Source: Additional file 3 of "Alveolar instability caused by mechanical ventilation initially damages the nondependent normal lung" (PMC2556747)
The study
The authors ventilate anaesthetised, paralysed, open-chest adult Sprague-Dawley rats at high pressure and film alveoli just under the pleura with an in vivo microscope. They compare lung position (dependent, underneath, or nondependent, on top) and low or high positive end-expiratory pressure (PEEP).

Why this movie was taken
It shows the dependent lung with low PEEP (control pressure 45 cmH2O, PEEP 3 cmH2O) at the 60-minute timepoint of this ventilation. The rat lies on its side and the microscope looks up from below. The pleural surface is held to a coverslip by gentle suction (5 cmH2O or less). Single panel, colour video under epi-illumination, with no fluorescent marker; the field contains subpleural alveoli. The respiratory rate was set to 20 breaths/min and fields were filmed through five breaths; the paper gives a field area of 1.22 × 10^6 µm². No clock or scale bar is visible in the frames seen, and the playback rate is not stated. The frames carry no label, so the identification rests on file number and caption.

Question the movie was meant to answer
How do the size and shape of alveoli in this lung region behave over the breathing cycle at this timepoint?

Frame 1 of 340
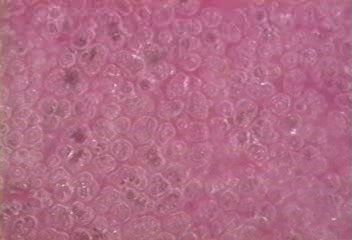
These are air-filled alveoli just beneath the pleura of a rat's lower lung. Type I cells and capillaries make up their thin septa, elastin and collagen let the septa stretch and recoil, and type II cells secrete the surfactant that lowers surface tension as an alveolus shrinks. In healthy lungs, alveoli studied this way generally change little in size with each breath and stay open at end-expiration.

This experiment strains that stability. High inflation pressure can stretch septa, leak plasma and impair surfactant, while the weight of overlying tissue compresses the dependent lung and a PEEP of 3 cmH2O gives little support against closure. The film tests whether these alveoli hold their size or swing open and shut.

At this moment many alveoli are open, since light reflecting at air–tissue boundaries outlines them as rounded rings of quite unequal size. Many sit apart with blood-rich tissue between them instead of sharing thin, flat walls, and patches toward the right and lower centre show few clear outlines. Those patches may be collapsed or fluid-filled, though poor focus or pleural contact could also hide alveoli there. The dark centres of some alveoli are probably views into deeper airspace. One frame cannot give the breath phase, so stability is still untested.

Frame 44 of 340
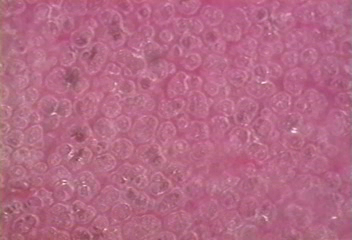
The alveoli hold their size and position through this interval: the same rounded airspaces remain open, with the same neighbours and no measurable swelling, shrinkage or collapse. Either the pressure across their walls is hardly changing, as it would late in expiration when flow has nearly stopped, or these alveoli are too stiff or too tethered to follow the pressure. At 20 breaths/min each breath lasts 3 seconds. If the film runs near ordinary video rate, this stretch is only about half a breath, so a quiet phase could explain it and stability across a full cycle is not yet shown.

While nothing moves, the blood colour deepens gradually across the whole field. Septal capillaries refilling after an earlier rise in airway pressure would do this, which again suggests expiration, though the camera's colour balance could drift.

No airspace opens in the poorly outlined tissue at lower right and lower centre. Faint rings can be traced within it, however, so at least some alveoli there are open and blurred rather than collapsed or flooded.

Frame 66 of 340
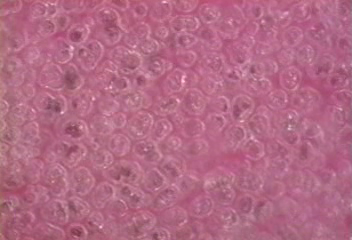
The lung now starts to move after a long quiet phase: the alveoli hold still for most of this interval, then shift together and change appearance within about four frames. This abrupt onset most likely marks the start of inflation, with the earlier stillness being end-expiration. That supports the quiet-phase explanation, so the stillness was not evidence of stability across a breath.

Most recognisable alveoli stay open beside the same neighbours and change little in diameter, so the parenchyma is mainly being carried sideways as a sheet. Their rims sharpen and more of their centres darken. Incoming air could do this by tensing the septa and filling deeper airspaces, but movement of the pleura through the focal plane would look much the same.

Rounded airspaces now stand out below the blood-rich band in the lower centre. Several of them were already faintly outlined in the same places, at a similar size, before the movement began, so they are mostly being sharpened rather than opened. That argues against fixed collapse there, and favours a change in focus over recruitment for the airspaces that can be matched.

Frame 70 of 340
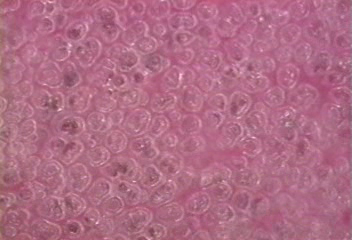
The parenchyma keeps sliding as one sheet, but its alveoli still do not visibly swell. Followed individually, the open airspaces shift together by roughly a sixth of an alveolar diameter, fastest at first and then slowing, while keeping their neighbours and nearly the same diameter. If this is inflation, as the abrupt onset suggested, the incoming volume is probably expanding lung elsewhere and dragging these alveoli along. Gentle suction on the pleura may also restrain them, and pressure may simply not have risen far yet.

The tissue between the alveoli also pales across the field, most strongly in the blood-rich band. Rising airway pressure would do this by squeezing blood out of the septal capillaries, so the paling supports the inflation reading, although more air in the light path could lighten the tissue too.

Many septal outlines look crisper, but a slight change in pleural height or motion blur easing as the tissue slows could do that without added air. The band persists with no clear new airspace opening inside it, so recruitment is not shown over this interval.

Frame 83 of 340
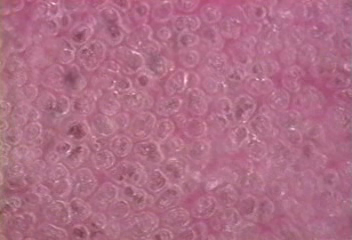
The lung reaches the end of a breath here. After the earlier shift the alveoli keep creeping the same way, by about a tenth of a diameter, and come almost to rest; then the whole sheet abruptly reverses and recovers most of its displacement within about four frames. Inflation that slows toward a peak, followed by a sudden reversal, fits a pressure-controlled breath released to PEEP. The change of direction makes this recoil, not a further displacement, and strengthens the inflation reading.

Through the peak and the early recoil the airspaces stay open with the same neighbours. Their diameters and spacing change very little, so no alveolus visibly snaps shut as pressure presumably starts to fall. Elastic tethering, or airspace changes elsewhere, could account for this.

The tissue pales further up to the peak, then begins to regain blood colour at the release, as expected if capillaries are squeezed and then let go. Septal rims soften, and outlines fade beside the blood-rich lower-central band. Softening across much of the field points to movement and a change of focus, so derecruitment is not shown.

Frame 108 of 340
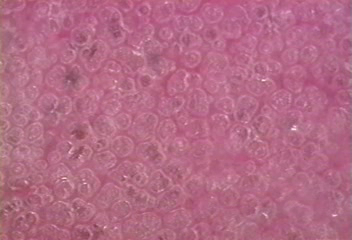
The lung finishes its recoil and settles into a rest phase, as expected if it is emptying to PEEP. The sheet of alveoli completes its return in about four frames and then barely moves, ending within a tenth of an alveolar diameter of where it lay before the breath. That fits rapid elastic recoil followed by fading expiratory flow.

Most open alveoli keep their neighbours and diameters, so expiration does not make them shrink measurably. Rims across the upper right become distinct again, supporting movement and focus as the cause of the earlier softening. Below the lower-central band several outlines fade, but most can still be traced in place at a similar size. Collapse should erase them, so pleural tilt out of focus is the better explanation.

The tissue between alveoli regains its blood colour, and it goes on doing so long after the sheet has stopped moving and the dark centres have paled. Movement through focus cannot easily explain that delay. Septal capillaries squeezed at high airway pressure are probably refilling as it falls, with automatic colour balance in the camera as a possible contributor.

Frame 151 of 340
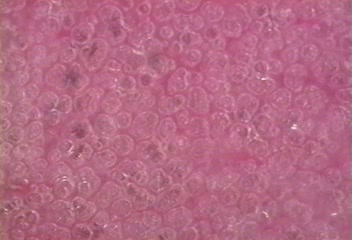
The lung rests at what is probably end-expiration, and its open alveoli neither shrink further nor close while it waits. They keep the same neighbours, outlines and diameters throughout, with only a very slight drift. An unstable alveolus can lose air gradually at low pressure, so this rest tests whether a PEEP of 3 cmH2O allows slow derecruitment. None is visible here.

Surfactant that still works and outward pull from neighbouring septa could keep these airspaces open. Small airways closing upstream could also trap gas in them, and still images of the surface cannot separate these causes.

The blood-rich band and the faint alveoli below it keep their outlines, so whatever blurred them during recoil is not progressing. Blood colour keeps deepening slowly across the whole field, then levels off. With the alveoli still, this is most likely the last of the capillary refilling after the breath. The long stillness after a brief movement supports the breath phases proposed earlier; another inflation should soon follow.

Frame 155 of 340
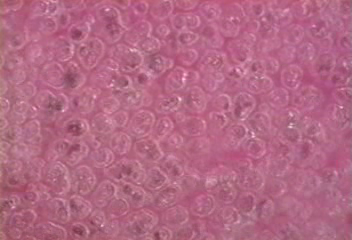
The next breath begins: the lung breaks its rest and the alveoli slide together by a fraction of a diameter over about three frames. The same abrupt start came roughly 90 frames ago, which would be one 3-second breath if the film plays near 30 frames per second. That recurrence strongly supports reading this as inflation and the preceding rest as end-expiration.

Most followed airspaces keep their neighbours and nearly the same diameter, so early inflation again displaces this subpleural layer more than it visibly expands it. Centres darken again within these few frames, before the surrounding tissue has paled appreciably. Emptying of septal blood is therefore unlikely to be the main cause, and a changed view into deeper airspace fits better.

Below the blood-rich band, airspaces that were faint at rest regain clear round outlines. They reappear where their outlines could already be traced, at a similar size, and rims sharpen elsewhere too, so pleural movement through focus explains this better than recruitment. The band itself stays without clear airspaces.

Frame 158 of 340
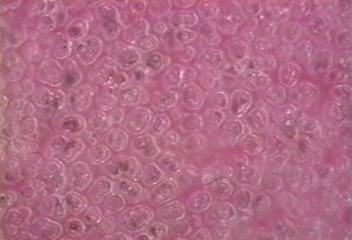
The inflation proposed in the last note continues to displace the lung more than it visibly expands its surface alveoli. The sheet slides steadily in one direction, by roughly a sixth of an alveolar diameter, and open airspaces keep their neighbours and nearly the same size and shape. Incoming gas is probably distending other lung and pulling this layer along through shared septa and pleura, though suction at the coverslip could also limit local swelling.

The tissue between alveoli now pales quickly over the whole field, a few frames after the movement began. Airway pressure rising above capillary pressure would compress the septal vessels with such a delay, whereas a shift in focus should act at once. A larger share of air in the light path could add to the paling.

Rims and internal reflections sharpen, including in airspaces below the blood-rich band. None opens from a collapsed point, and the band stays without clear airspaces, so early inflation again gives no firm evidence of recruitment here.

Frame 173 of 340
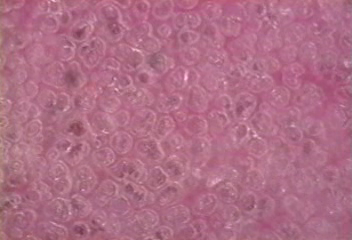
The lung reaches peak inflation and then begins to empty. The alveolar sheet slows to a brief hold, then abruptly reverses direction and moves back within a few frames. That reversal is stronger evidence for ventilator release and elastic recoil than the timing alone, and it comes roughly 90 frames after the matching movement in the previous breath.

Most traceable alveoli keep their neighbours and change little in diameter, both during the hold and as the recoil starts. Septal tethering may help them resist closure, though gas redistribution at depth and suction at the pleura remain possible.

The tissue grows paler until the hold and only begins to regain blood colour as the recoil starts, so the capillaries probably stay compressed for as long as pressure is high. Rims blur widely as the tissue reverses and only partly sharpen afterward, while some dark centres pale. Several airspaces below the blood-rich band stay recognisable, so recoil has not collapsed them, although fading toward the right leaves alveoli there harder to judge.

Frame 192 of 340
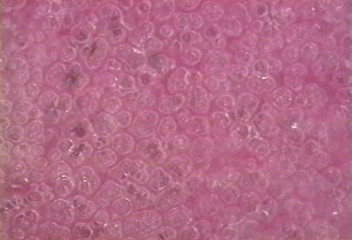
The lung completes its recoil and settles to rest, as it did after the previous breath: the alveolar sheet finishes moving in about five frames, then almost stops, consistent with expiratory flow dying away as pressure approaches PEEP. Alveoli that can be followed left of centre keep their neighbours and nearly the same diameters, so a second release from high pressure neither empties nor closes them visibly.

Below the blood-rich band, several airspaces that were clearly ringed with dark centres lose contrast. Most of their outlines can still be traced in place at a similar size, and none is seen shrinking to closure, while rims sharpen at upper right meanwhile. Pleural tilt through focus therefore fits better than collapse, though one or two rings become too faint to judge.

Dark centres pale quickly, while the blood colour between alveoli returns more slowly and is still deepening after the sheet has stopped. Capillary refilling as airway pressure falls is the likelier cause of that slow change.

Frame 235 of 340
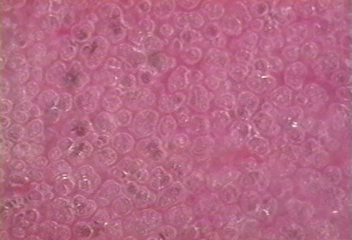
The lung rests at probable end-expiration for a second time, and its open alveoli again neither shrink nor close while they wait. Recognisable airspaces keep their neighbours, rounded outlines and diameters throughout, with no gradual loss. For the alveoli that can be traced, this repeats the earlier result: if PEEP is 3 cmH2O here, surfactant, septal tethering or gas trapped behind closed airways is enough to hold them open between breaths.

Airspaces below the blood-rich band stay faintly outlined without fading further. Rings that remain in place for the whole pause are not closed alveoli, so the loss of contrast during recoil is mostly a shift out of focus.

Blood colour deepens slowly over the whole field during the pause, by about a quarter of the change seen across a breath. The same slow return followed the previous breath, so late refilling of capillaries at low airway pressure is the best reading, although the camera's colour balance might contribute. On the established rhythm, the next inflation is due within about ten frames.

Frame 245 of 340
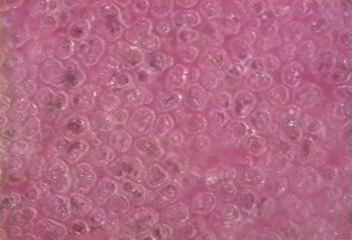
The third inflation begins on the rhythm predicted: the alveoli rest for about seven frames, then shift together by a small fraction of a diameter over the last three, again about 90 frames after the previous onset. Most traceable airspaces keep their neighbours and nearly the same diameters, so early gas entry still displaces this layer more than it visibly expands it.

Rims sharpen and centres darken widely as movement starts, while bright reflections inside several alveoli dim or move. The tissue between alveoli has scarcely paled yet, so blood leaving the septa does not explain the darkening. Changed septal tension and curvature may contribute, but a pleural shift through focus could do much of this.

Below the blood-rich band, round airspaces become distinct again where outlines were faint at rest. The change is clearly reversible and breath-linked, but the rings return where they were already traceable, with none growing from a collapsed point, so refocusing is likelier than cyclic reopening. The band itself stays without clear airspaces.

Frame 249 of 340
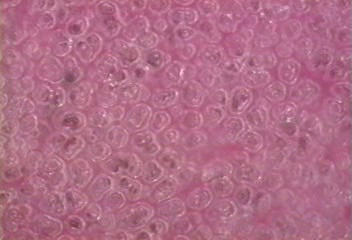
The third inflation carries the lung surface a little farther, then slows: the alveoli slide together by a fraction of a diameter, mostly over the first two frames. Traceable airspaces keep their neighbours and nearly the same diameters, so this layer again responds to rising pressure mainly by moving. Deeper or neighbouring lung is probably taking up the gas, though swelling toward the microscope would escape a surface view.

The tissue now pales across the field, most in the blood-rich band, trailing the movement by a few frames as in the last breath. That order fits capillaries being squeezed as airway pressure builds.

Left of the band, one alveolar outline resolves into two adjoining compartments without growing overall. A septum or the rim of a deeper airspace has probably come into view, perhaps as tension flattens the pleura, so this does not show a new alveolus being recruited.

Below the band, rings and a dark-centred airspace become more distinct, again without expanding from a closed point. The band still shows no clear airspace, so pressure early in this breath has not visibly opened it.

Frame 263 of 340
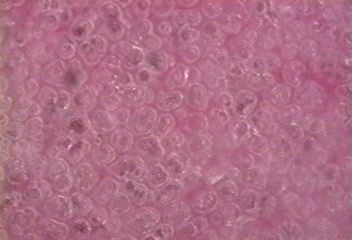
The lung reaches peak inflation, then releases for a third time: the alveoli creep onward by about a tenth of a diameter and come to a brief hold, then the sheet reverses within the last four frames, again about 90 frames after the matching movement. Inflation and plateau therefore occupy roughly a fifth of each cycle, leaving most of the breath for expiration and rest at low pressure, when unstable alveoli would have time to close.

Traceable alveoli keep their neighbours and nearly the same diameters through both hold and early recoil, so neither high pressure nor its release visibly changes their size. Septal tethering, stiffness or suction at the pleura could explain this.

The tissue pales up to the hold and has only begun to regain blood colour at the end, as if capillaries start to refill once airway pressure falls. As the tissue moves, rims soften. Below the band, several rings fade but remain recognisable, and none is seen shrinking. Since outlines soften far from the band too, passage through focus remains the likelier cause than closure at this moment.

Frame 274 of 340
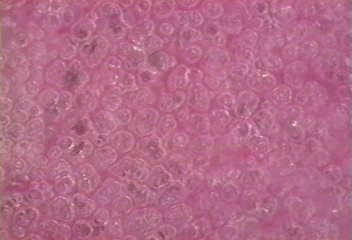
The lung finishes its third recoil and nears rest: the alveolar sheet drifts for about five frames, then almost stops, as expected when expiratory flow dies away toward PEEP. Alveoli followed left of centre keep their neighbours and nearly the same diameters, so falling pressure again does not visibly shrink or empty them.

Just below the blood-rich band, rings that were still distinct early in recoil lose contrast within the same few frames, but most can still be traced in place at the end. Toward the lower right, rims sharpen at the same time as those below the band and left of centre soften. Closure would not sharpen neighbouring alveoli, so this opposite change points to the pleura tilting through focus as the lung recoils.

Dark centres pale as the tissue moves, whereas the blood colour between alveoli returns more gradually and continues after the sheet has nearly stopped. Septal capillaries are probably refilling as airway pressure falls, though the camera's colour balance may contribute.

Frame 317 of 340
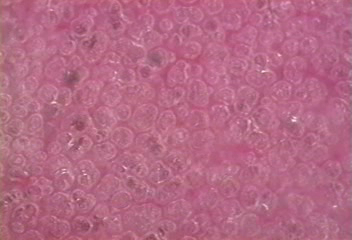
The lung rests at probable end-expiration for a third time, and its traceable alveoli again neither shrink nor close. They keep their neighbours, rounded outlines and nearly the same diameters through the low-pressure phase. Three rests without visible loss make slow derecruitment unlikely in these airspaces, though stable outlines cannot tell well-supported alveoli from ones holding trapped gas.

The rest is disturbed this time. After about 17 still frames the whole sheet begins to slip, gaining roughly a fifth of a diameter in uneven steps, including a brisk one about four frames before the end. The slip starts well after recoil has finished and runs largely in the direction taken during inflation, so a last trickle of expiratory flow cannot explain it. The alveoli do not change size with it, so the pleura is probably slipping under the coverslip, or the preparation is moving.

Below the blood-rich band, faint rings remain and none progressively disappears, so their fading still belongs to the recoil. Blood colour again deepens slowly, as in the earlier rests. On the established rhythm, inflation is due in about 15 frames.

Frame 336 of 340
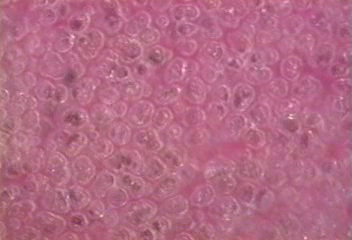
The fourth inflation arrives on the predicted rhythm. The alveoli rest for about 15 frames, then shift together within the last four, about 90 frames after the previous onset. Alveoli followed left of centre keep their neighbours and nearly the same diameters, so rising pressure again displaces this layer more than it visibly expands it. Centres darken widely at once, while the tissue has only begun to pale, so a changed view into deeper airspace explains the darkening better than loss of septal blood.

Just below the blood-rich band, rounded, dark-centred airspaces become distinct for a fourth time, none seen growing from a collapsed point. Toward the lower right, meanwhile, faint rings blur further. Inflation should not close alveoli, so this opposite change favours pleural tilt through focus in both places. The band itself becomes better defined but still shows no airspaces.

Across the three complete cycles seen, the traceable alveoli stay open and nearly constant in size. The band, and the faintest rings beside it, remain undecided.

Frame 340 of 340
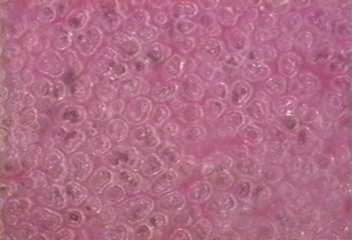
The fourth inflation carries the lung surface a little farther and then slows, as the third did: the alveoli slide together by roughly a sixth of a diameter, mostly in the first two frames, keeping their neighbours and nearly the same diameters. Left of the blood-rich band several rims sharpen, and one round airspace gains a crisp inner outline without growing, so a change in focus or septal tension explains it better than added air.

Below the band, dark-centred airspaces become more distinct, but none opens from a collapsed point. The band and the tissue between alveoli across the field pale together, as in each earlier inflation. Rising airway pressure is probably squeezing blood from septal vessels, though more air in the light path would lighten the tissue too. No airspaces appear in the band.

The film ends before this breath releases. The alveoli that can be traced behave as stable, moving far more than they change size. Most airspaces below the band can be matched between rest and inflation as well, so refocusing is likelier than cyclic reopening there; only the band itself and the faintest rings could hide unstable alveoli.

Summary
Subpleural alveoli are kept open by airway pressure, surfactant that lowers surface tension as they shrink, and the pull of elastin and collagen in neighbouring septa. High-pressure ventilation can damage these supports, and a PEEP of 3 cmH2O gives the compressed dependent lung little help at end-expiration. The lung rests until about frame 62, then shows inflation starting near frames 63, 153, 243 and 333, with abrupt reversals near 80, 170 and 260. That 90-frame rhythm would match the 3-second breath if the film plays near 30 frames per second. The phases are inferred without a pressure trace, but in the study's nondependent low-PEEP film, also on a 90-frame rhythm, alveoli are recruited in an equally brief phase. At each onset the parenchyma slides as a sheet by nearly half an alveolar diameter, holds briefly, recoils and rests. Traceable alveoli keep their neighbours and nearly constant diameters through three complete cycles. Below a blood-rich band, airspaces sharpen with inflation and fade during recoil, but most stay traceable at rest. Blood colour pales with each inflation and returns slowly. During the third rest the sheet slips irregularly, without any change in alveolar size.

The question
Traceable alveoli are stable: they stay open and rounded, of unequal size, and move far more than they swell or shrink. Their spacing changes by only about 2% between rest and peak, as a slight shortening along one axis rather than expansion. Comparing rest (frames 60, 108) with peak (78, 168, 257) shows this best, and the rests up to 151, 235 and 317 show no slow closure. Below the band, airspaces clear at 78 and 168 remain faintly outlined at 108 and 192, while alveoli at lower right blur as these sharpen, so pleural tilt is likelier than collapse. In the nondependent low-PEEP film, alveoli vanish into blood-rich tissue at every expiration; nothing like that happens here. Depth is invisible, the band itself shows no airspaces in any phase, and one field of one animal cannot show how common this stability is.

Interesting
First, the alveolar layer moves without visibly expanding. Gas may distend deeper or neighbouring lung; alveolar ducts have been proposed to take up the volume (discussed in PMC2206429). Suction may also restrain this layer: in earlier work cited there, normal alveoli changed area by 1.1% with suction and 8.3% without. I am confident of the motion, not the cause. Optical coherence tomography at varied suction, with synchronised airway pressure, would measure depth and volume changes.

Second, many alveoli are rounded and separated by blood-rich tissue instead of packing as polygons with thin walls, as they do in the study's normal-lung film. This could reflect interstitial oedema, vascular congestion, or flooded or collapsed alveoli between open ones; an optical section near the pleura could look similar. I am moderately sure of the separation, unsure of its meaning. Histology of the same field, fixed at known airway pressure, would help.

Third, the tissue pales a few frames after each inflation starts and regains its blood colour over some 40 frames after release, long after the sheet has stopped moving. Focus alone does not fit that delay. Capillaries probably empty under airway pressure and refill afterward; in ventilated rabbits at high driving pressure, the share of perfused lung microvessels fell from about 54% in expiration to 14% in inspiration (PMC11618265). I am confident of the cycle and moderately so of its cause, since more air in the light path and automatic colour balance could contribute. Fluorescent plasma or red-cell tracers with pressure-gated, focus-tracked imaging would test it.

